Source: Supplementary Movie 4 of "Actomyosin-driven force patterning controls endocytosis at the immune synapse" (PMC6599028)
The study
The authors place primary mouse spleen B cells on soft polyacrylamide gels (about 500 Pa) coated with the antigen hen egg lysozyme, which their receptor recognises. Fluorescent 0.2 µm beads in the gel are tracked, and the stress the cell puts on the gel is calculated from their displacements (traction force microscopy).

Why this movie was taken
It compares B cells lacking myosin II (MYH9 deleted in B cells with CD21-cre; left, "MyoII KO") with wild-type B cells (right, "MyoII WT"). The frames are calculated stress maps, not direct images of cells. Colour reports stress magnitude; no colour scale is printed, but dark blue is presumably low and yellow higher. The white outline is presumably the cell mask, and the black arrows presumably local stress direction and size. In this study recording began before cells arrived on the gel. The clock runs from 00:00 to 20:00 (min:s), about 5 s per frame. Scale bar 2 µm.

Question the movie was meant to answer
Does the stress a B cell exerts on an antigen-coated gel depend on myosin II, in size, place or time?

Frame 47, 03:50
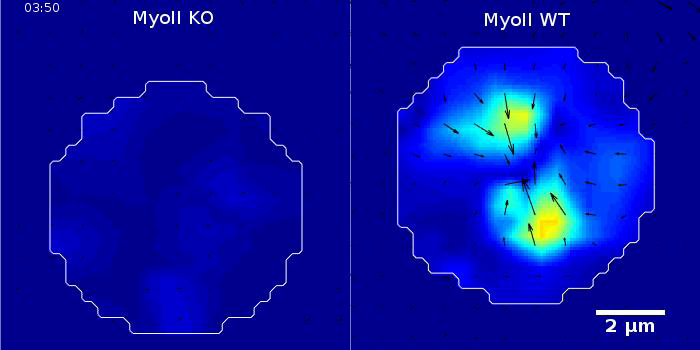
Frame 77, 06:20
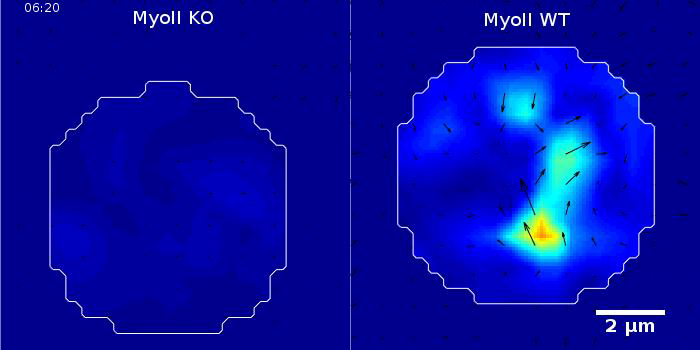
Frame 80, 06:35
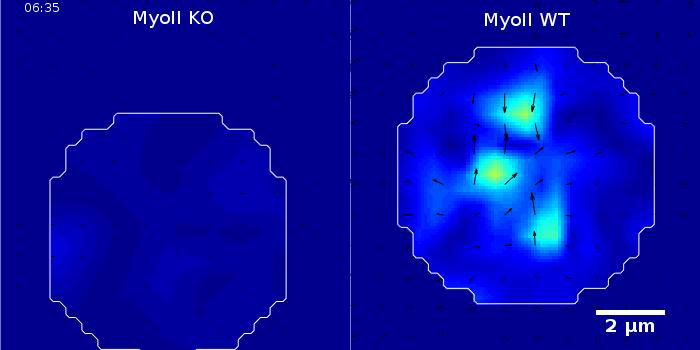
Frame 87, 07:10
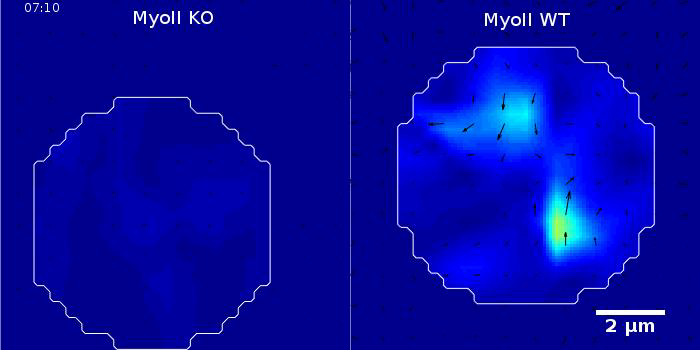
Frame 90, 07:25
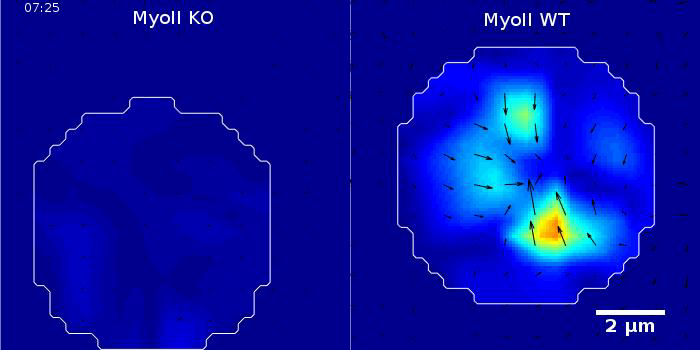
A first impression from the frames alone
One flank reverses from inward to outward or sideways pull in the middle of the movie, then turns inward again. Seen: at 02:50 and 04:00 this flank pulls inward. At 06:15, 06:20, 08:30 and 12:30 a band at nearly the same place pulls obliquely toward the cell edge, and weak arrows there still point outward or along the axis at 06:50 and 14:50. By 16:30-17:05 the flank again pulls inward. Nearly all the rest of the synapse has let go at 06:50, yet a weak outward patch remains here. The outward phase overlaps the weaker middle period that the notes describe. Inference: the contractile network may split, with this flank joining a second array or protrusive actin, and whole-synapse contraction may be strong only when the flank rejoins. The band lasts for more than one time point (06:15-06:20) and lies well inside the mask, unlike the edge flashes.

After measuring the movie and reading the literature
One flank briefly stops pulling inward, once reversing
In one wild-type B cell pulling on a soft gel, the right-hand side of the contact pulled inward, turned outward once for about a minute, then showed no steady inward or outward pull for about nine minutes before turning mostly inward again; the cause cannot be told from this movie.

The test that would decide the cause, raw beads with actin and myosin in this cell, cannot be run: the movie holds only calculated stress maps. What follows concerns one flank of one cell and one outward bout.

A B cell on antigen-coated gel should drag the gel toward the centre of its contact. The first reader saw one flank reverse and return. I read direction and magnitude at every arrow in all 241 frames. The flank, 1-2 µm right of centre, pulls inward in 80% of frames from about 1:40 to 5:00 and in 52% after 15 minutes. From 5:00 its pull turns through the cell's axis, and it is outward in 10 of 12 frames from 5:55 to 6:50. After that it is neutral: from 7:00 to 15:30 the mean sideways component is about zero, and the arrows cited at 8:30, 12:30 and 14:50 lie mostly along the axis. So the slow course and one outward minute are confirmed; a long outward phase is not.

Does the contractile network split, and contract strongly only when this flank rejoins? The flank is more outward when the rest is weaker (r = -0.51), but the left flank, which never reversed, gives -0.60, so this only says that flanks share the whole-cell contraction. And reversal is strongest, 5:55-6:25, while the rest pulls at 5.0, near its earlier 5.5. The mechanism is unsupported.

A measurement artefact is not proved either. Edge flashes at 5:40, 5:50 and 6:00 lead into the bout on the same side, but over the whole movie flash frames are no more often outward (4 of 28) than others (27 of 193). The smooth turn and the agreement of several nodes also speak for a physical change, though bead spacing makes nodes non-independent.

What weakens the novel reading most is the controls. Neither of two other contracting cells reverses for a minute, though one was filmed for only 50 frames. One cell on BSA, hardly contracting inward, has an outward patch in 83% of frames. Outward stress alone is therefore no sign of a second contractile array.

The paper reports central beads moving against their neighbours, attributes these to local, partly vertical actin forces, and says its traction method cannot compute them; Fig. 8j draws them in mixed directions. None of the eight figures follows one flank in time, and Fig. 4f skips the bout; Supplementary Note 1 was unavailable. Outward shear within an immune contact is known for T cells.

I judge this one case of local non-centripetal displacement or uneven contraction, real or tracking error, with about an 8% chance of a true sector reversal.

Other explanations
1. Uneven contraction, about 30%: the convergence point shifts or stretches toward this flank, so arrows left of it look outward relative to the mask centre. For: gradual turn through the axial direction; weak inward arrows face the band at 8:30 (edge -0.07); skewed maps between contractions in Movie 3. Against: no counter-pull at the edge at 6:15-6:20 (0.04, -0.04).
2. Split contractile array or actin pushing outward, about 10% (first reader). For: the bout is smooth and starts while the rest pulls; the paper links local bead movement to actin patches (Fig. 5e,f). Against: no actin or myosin channel here; 0 of 2 other cells repeat it; the load correlation is no stronger than in the left flank, which never reversed (-0.51 against -0.60); the rest contracts near normally in frames 72-78.
3. Fixed reference offset or slow drift, about 5%. For: a BSA-like offset would show once contraction drops. Against: near-zero mean in frames 85-187 and a rotating vector.
The myosin KO panel is too dark for arrow directions, so it is not a test.

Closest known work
Nearest: PMC6599028 (source, opened): central, local, disorganised displacements opposed to global centripetal pulses. Left as new: only one flank's time course in one cell, with one outward minute.
PMC6946705 (opened at passages): outward shear up to 100 Pa within a T-cell contact on microparticles, with pulling spots that come and go within minutes along with actin; different cell type and geometry, and no flank that reverses and returns in the passages read.
PMC8966475 (opened at passages): in cytotoxic T cells inward actin flow is less organised than myosin flow; flow, not stress reversal.
PMC6917489 (opening only): B-cell synapse actin foci and linear filaments, highly dynamic; no traction direction there.
PMC9142150 (opening only): contractile B-cell actomyosin arcs flowing inward; no reversal there.

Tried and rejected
A free-length arrow reader was contaminated by neighbouring arrowheads and mask outline; replaced. The correlation with total load as evidence for 'rejoining' was rejected: the left flank gives -0.60 against -0.51. Edge flashes as the general cause were rejected (4 of 28 against 27 of 193); they remain only a coincidence in time for this bout. Purely random direction changes rejected: autocorrelation 0.54 at 5 s, 0.32 at 30 s, 0.19 at 1 min. Fixed offset through the middle rejected (near-zero mean). Frozen frames rejected. Half-max size of the flank band unusable because it merges with the lower hotspot. Automatic grid finding too coarse; grids for other movies set from tail positions and checked on overlays. Run length depends on the fit: the longest unbroken outward run in the 45° sector is 7 frames in one fit, 4 in the other; 4 frames equals the longest run in Movie 3.

